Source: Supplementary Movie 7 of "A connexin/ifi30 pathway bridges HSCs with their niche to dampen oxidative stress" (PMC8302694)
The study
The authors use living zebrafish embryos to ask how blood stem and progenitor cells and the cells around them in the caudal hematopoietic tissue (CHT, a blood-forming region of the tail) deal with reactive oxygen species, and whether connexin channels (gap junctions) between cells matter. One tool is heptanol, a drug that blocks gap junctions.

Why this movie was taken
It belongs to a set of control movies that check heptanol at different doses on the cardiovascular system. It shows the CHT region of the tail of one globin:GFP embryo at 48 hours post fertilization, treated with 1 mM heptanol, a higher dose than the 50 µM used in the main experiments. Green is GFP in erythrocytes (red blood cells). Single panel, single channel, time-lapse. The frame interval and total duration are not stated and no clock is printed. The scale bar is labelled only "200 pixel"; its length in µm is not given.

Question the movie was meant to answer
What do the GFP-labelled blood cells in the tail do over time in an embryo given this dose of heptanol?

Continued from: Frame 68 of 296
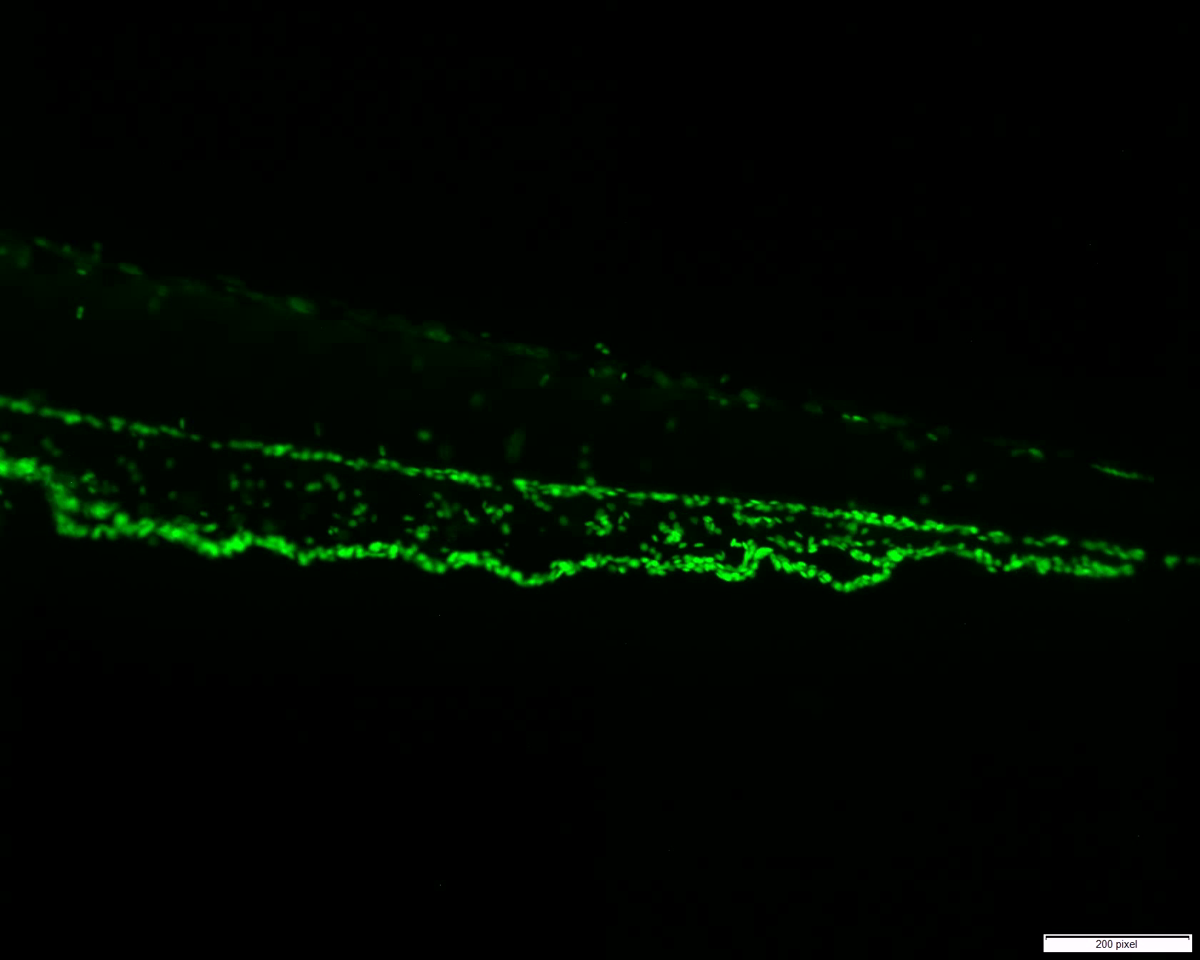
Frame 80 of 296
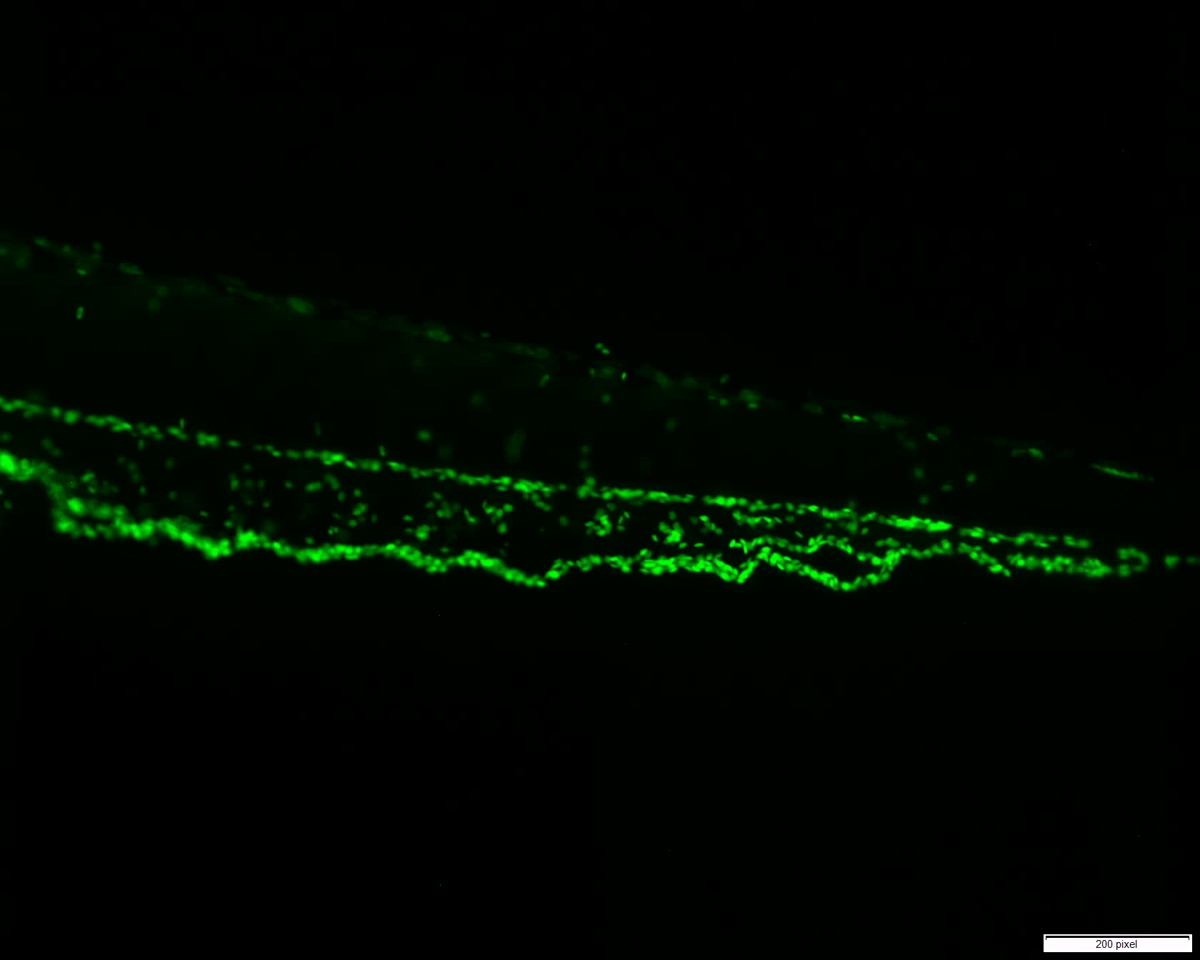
The heart probably still supplies the driving pressure, because red cells keep advancing tailward in the artery. The proximal gap between erythrocyte trains moves about five cell lengths and widens slightly, and the mid-arterial gap passes the mouth of the intersegmental vessel. The motion is even from start to finish, with no hold and no backflow, so individual beats are either very weak by the time they reach the tail or smoothed out along the way.

At the tail tip, a small group of red cells now rounds the turn that had emptied, with a gap behind it, so the spacing of the arterial trains is carried over into the vein and delivery there comes in batches. The load in the venous routes also changes: the upper channel beside the deep scallop refills into a nearly continuous arch, while cells at its headward junction become less crowded. Cells pass the junction without stopping, so the channel's earlier thinning was a sparse stretch moving through, not a lasting loss of flow.

Most scattered plexus cells, and those in the intersegmental and dorsal vessels, remain in place.

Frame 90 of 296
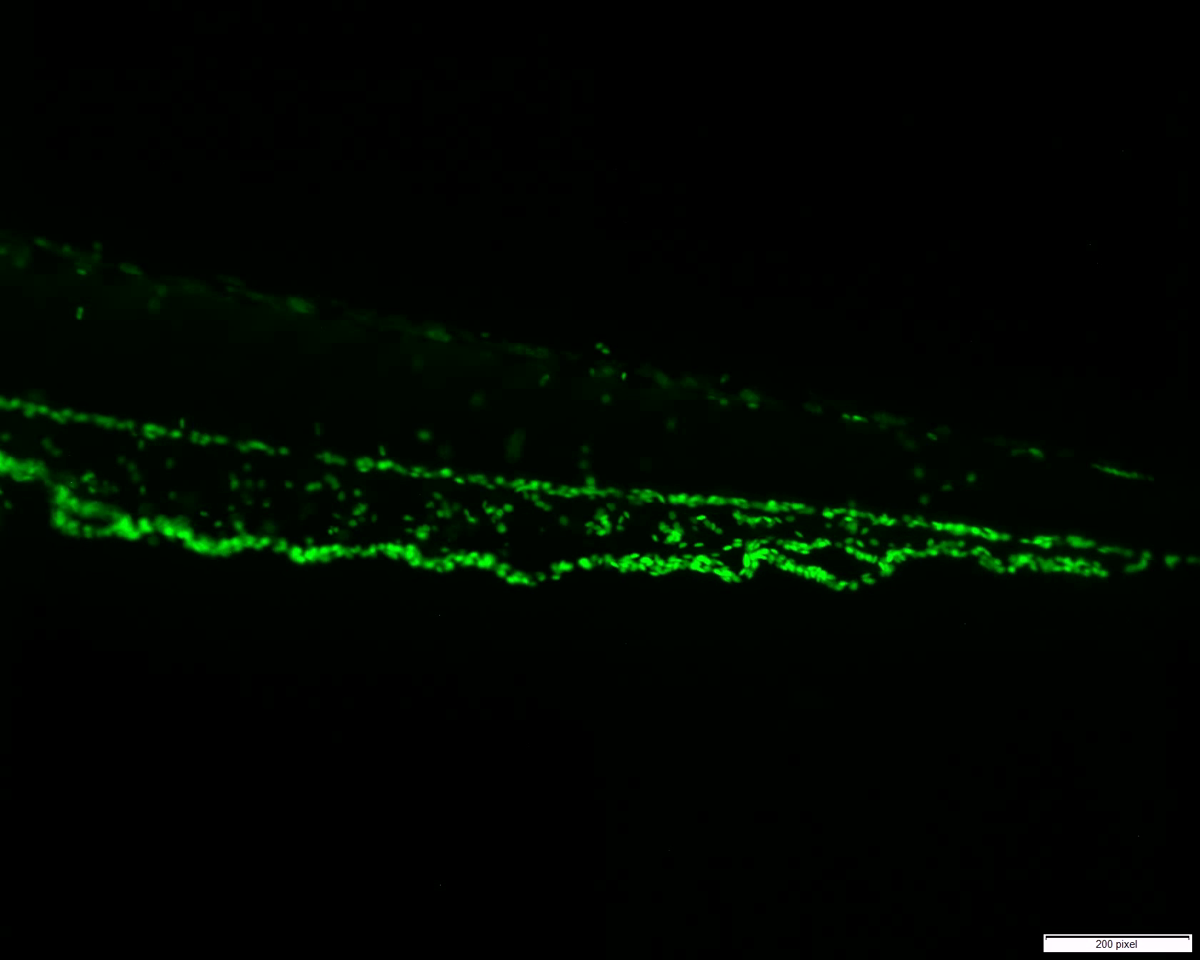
The loop keeps turning over at the tail tip, where one batch of red cells completes the artery-to-vein transfer. The group rounding the turn joins the back of the venous file, while the leading arterial cells cross the gap behind it and enter the turn as a thin, loose file. A new short gap separates them from the venous file, so delivery there remains batchwise.

Upstream, the proximal and distal arterial gaps both advance about six cell lengths, at the same steady pace, and the proximal gap widens. A train follows behind it, so red cells are still arriving. The lack of any slowing or reversal shows that pressure is maintained, but it gives no sign of separate beats.

Around the deep venous scallop, cells thin out along the bottom and tailward limb but are dense at the headward junction, where the upper channel joins. Two streams merging there probably pack the cells more closely, and they continue to flow. Cells in the intersegmental and dorsal vessels, and most scattered plexus cells, still hold their places.

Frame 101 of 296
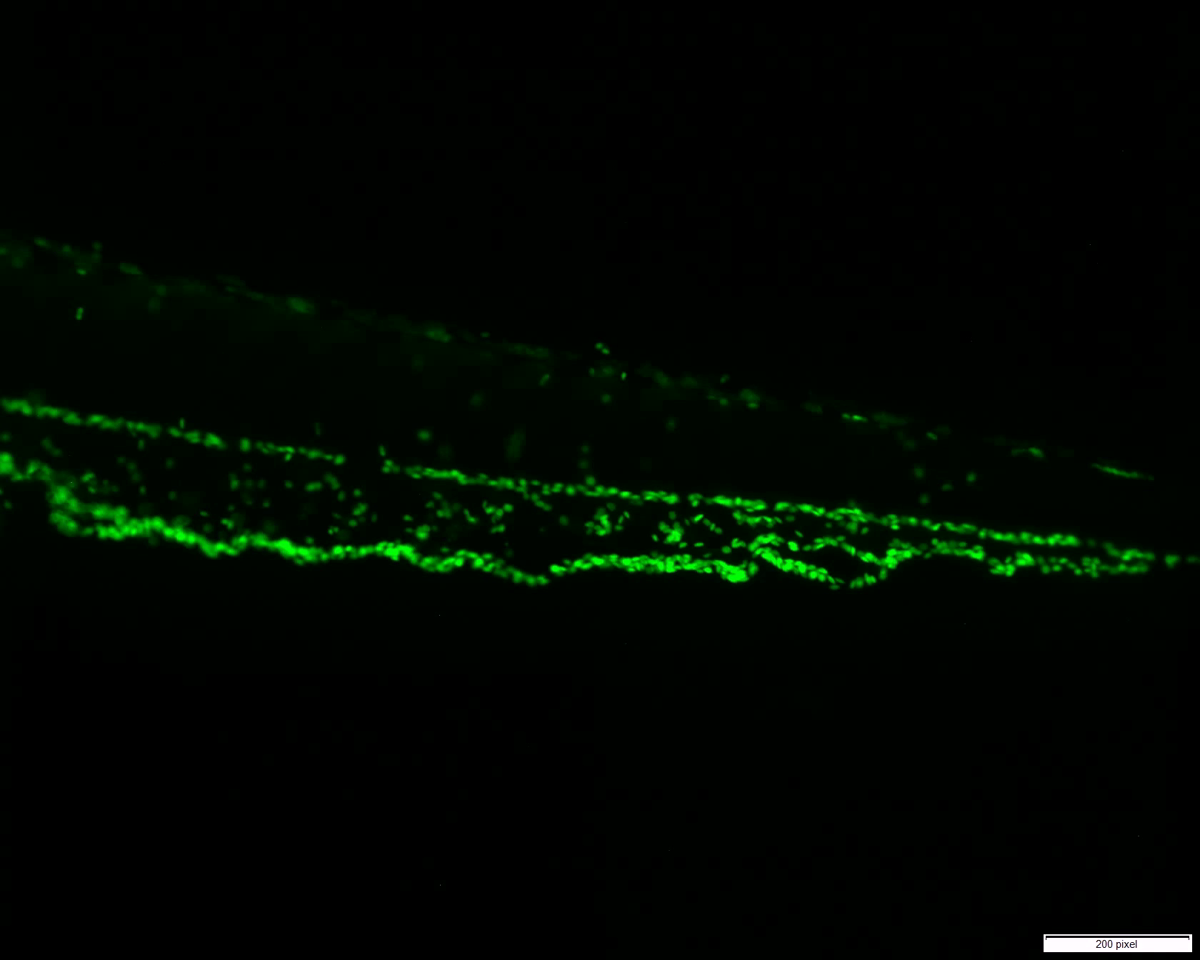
The heart is probably still driving the loop, because erythrocyte trains throughout the caudal artery move tailward again at an even pace. The wide proximal gap shifts about seven cell lengths and opens further, to about four cell lengths. Behind it, a shorter gap now separates two trains, so red cells keep arriving from upstream, but with more plasma between them than at the start. In the distal artery, the dense group travels at least as far, again without pause or reversal.

At the tail tip, the loose arterial file rounds the turn and joins the venous file, closing the break there and completing another batchwise transfer. Crowded cells at the headward junction of the deep scallop pass into the main vein, leaving a small break behind them, so that crowding was moving blood and not an obstruction.

Cells in the intersegmental and dorsal vessels, and most scattered plexus cells, remain in place. Persistent flow in the main loop therefore has not restored visible movement in these side routes.

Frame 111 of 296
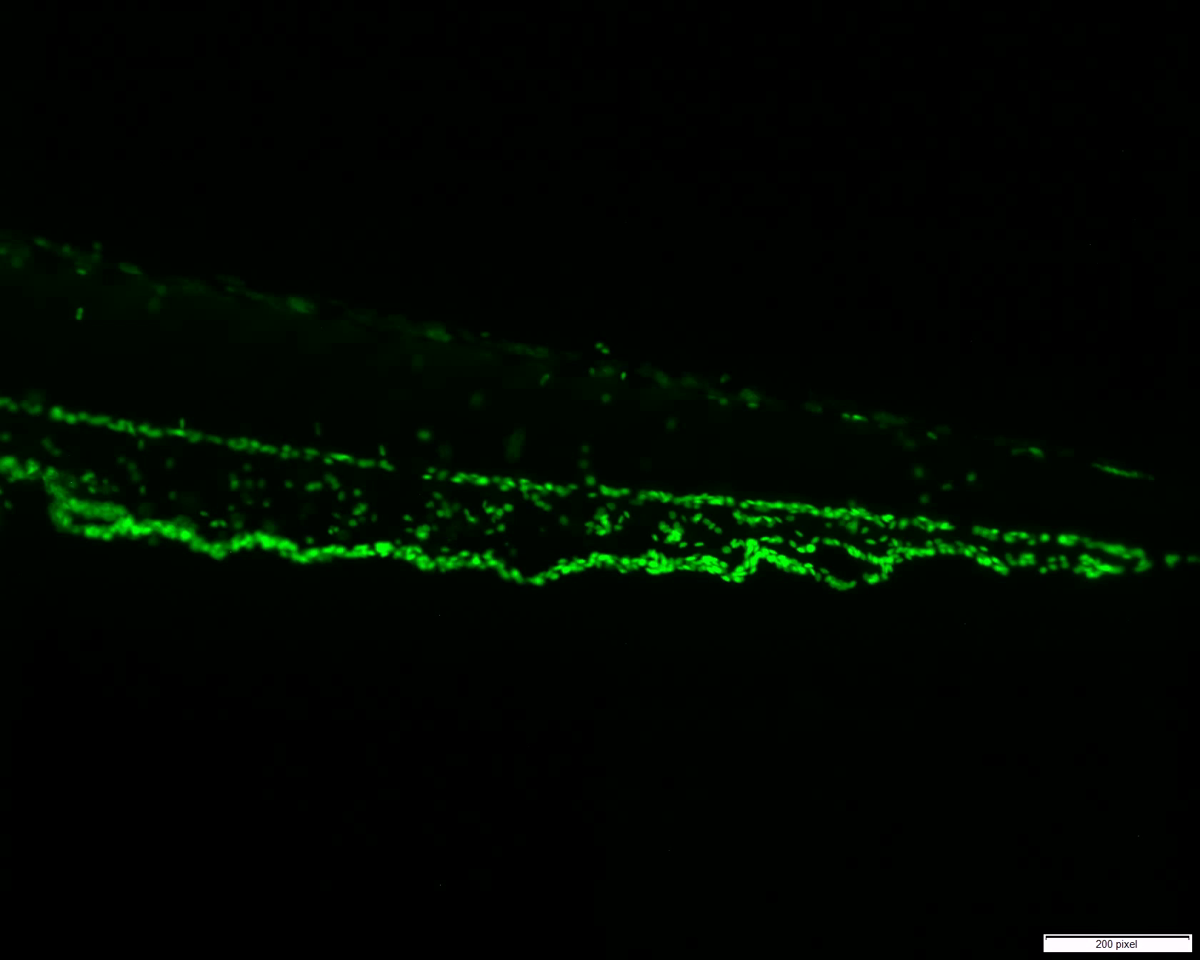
The main loop stays perfused, a little more slowly than at first. The proximal arterial gap moves tailward by about five cell lengths, and cells throughout the artery now cover about five-sixths of the distance per frame that they did in the opening frames. They do so evenly, without holds or reversal. A modest fall in driving pressure is one explanation, and this interval cannot say whether it will last.

Erythrocytes also regroup at the headward junction of the deep venous scallop, filling the limb and closing the small break seen earlier, as cells keep arriving from the tailward side.

The proximal gap narrows slightly as a new one opens behind the dense group in the distal artery, so cells are still being redistributed within plasma. More red cells follow from upstream. At the tail tip, the leading cells crowd the turn and the start of the vein, continuing batchwise delivery.

Cells in the intersegmental and dorsal vessels, and most scattered plexus cells, again stay put.

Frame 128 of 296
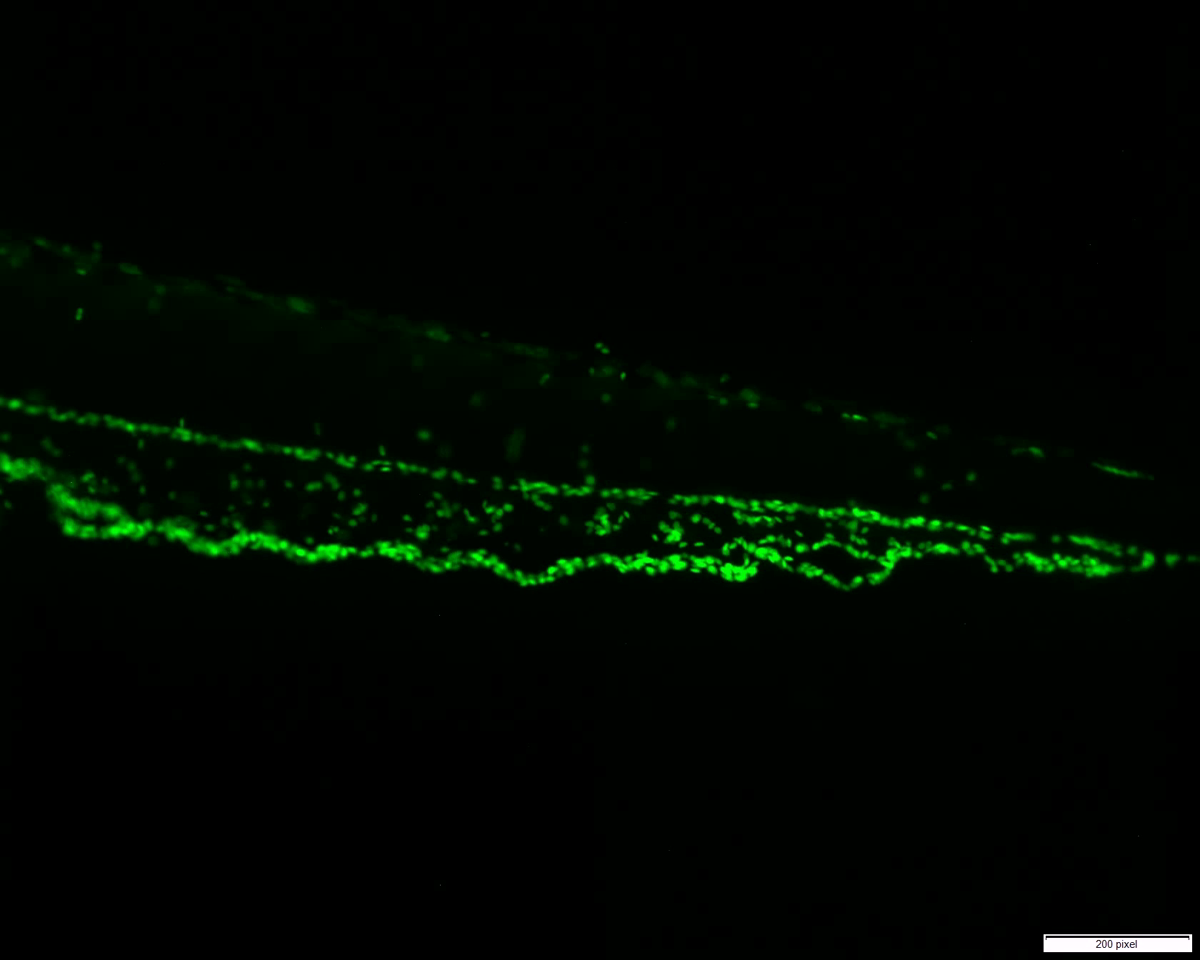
The embryo keeps its main loop perfused, and arterial erythrocytes advance steadily throughout, as they have all along. The proximal gap moves tailward by about eight cell lengths and narrows, while the distal gap travels at least as far. Cells follow from upstream, so supply continues, though the proximal file is looser than in the opening frames. The pace is slightly above that of the last interval but still about a tenth below the start, so the earlier dip has only partly recovered. A weakly beating heart remains the likely drive.

At the tail tip, cells that had crowded the turn pass into the vein and pack into a dense file, leaving the turn thinner behind them. Farther headward, erythrocytes leave the limb at the headward junction of the deep scallop and bunch in the adjoining main vein, while others now outline a small side loop there. The crowding has moved with the blood, as a passing dense stretch would.

Intersegmental, dorsal and most scattered plexus cells still hold their places, so even sustained flow in the loop does not visibly recruit these side routes.

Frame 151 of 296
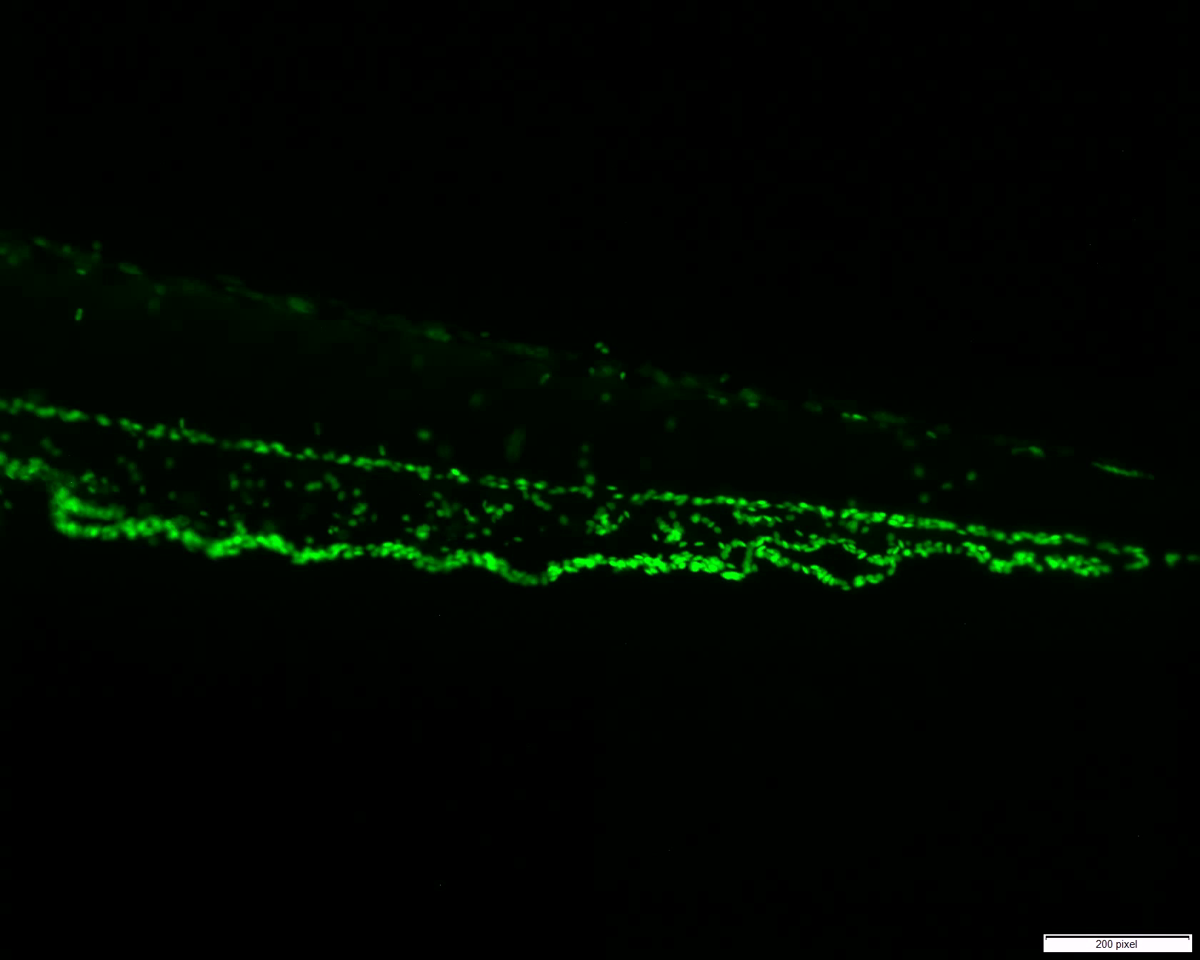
The heart is probably still driving the loop, at about nine-tenths of its opening pace. The proximal arterial gap moves tailward by about thirteen cell lengths, past the intersegmental mouth, and narrows as red cells redistribute. Flow never reverses. Over the frames so far, arterial speed carries a faint ripple: all along the vessel it rises and falls by about 5% roughly every five to six frames. A regular ripple shared by the whole artery is what a heartbeat would give after strong damping, or from a feeble pump, and is better evidence for a beating heart than the advance alone.

In the distal artery, following erythrocytes fill the sparse stretch, making a nearly continuous file up to the turn. The dense venous file beyond it drains headward faster than the turn refills it, leaving a fresh gap behind. Cells from that file also close a break leading to the deep scallop, so batches persist after rounding the tail tip. Upstream, the arterial file is looser again, but still supplied.

Intersegmental, dorsal and most scattered plexus cells stay in place, which still fits lodging or very low pressure in those routes.

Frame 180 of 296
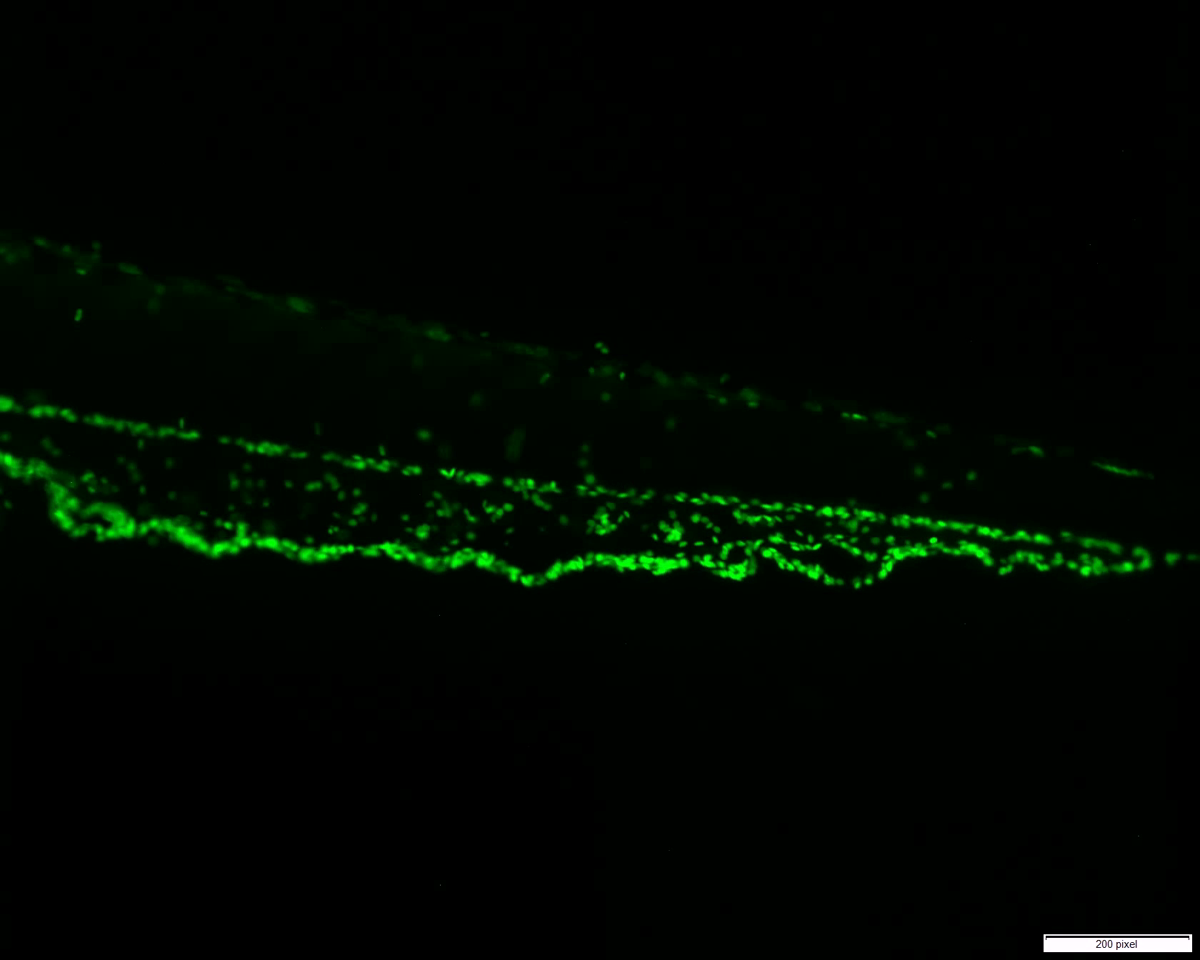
The heart is probably still supplying the tail, but erythrocytes now enter the caudal artery in looser batches. The proximal file has split into short trains with several plasma gaps, while a dense, nearly continuous file still occupies the distal artery. The thinning that began upstream has therefore not yet reached the tail end of the vessel. The gap followed earlier can no longer be identified, but cell-by-cell motion still can: the pace is even and about a fifth below that of the opening frames.

At the tail tip, red cells round the turn and close the break behind the venous file, continuing batchwise delivery. In the deep venous scallop, cells thin out at the bottom by midway, and the sparse stretch persists while they gather at the headward junction and along the tailward limb. The upper channel also becomes patchier. Cells keep moving through the junction, so this is a change in how tightly they are packed.

In one looped side channel of the plexus, single cells creep along at roughly a fifth of arterial speed. Intersegmental, dorsal and most scattered plexus cells remain in place.

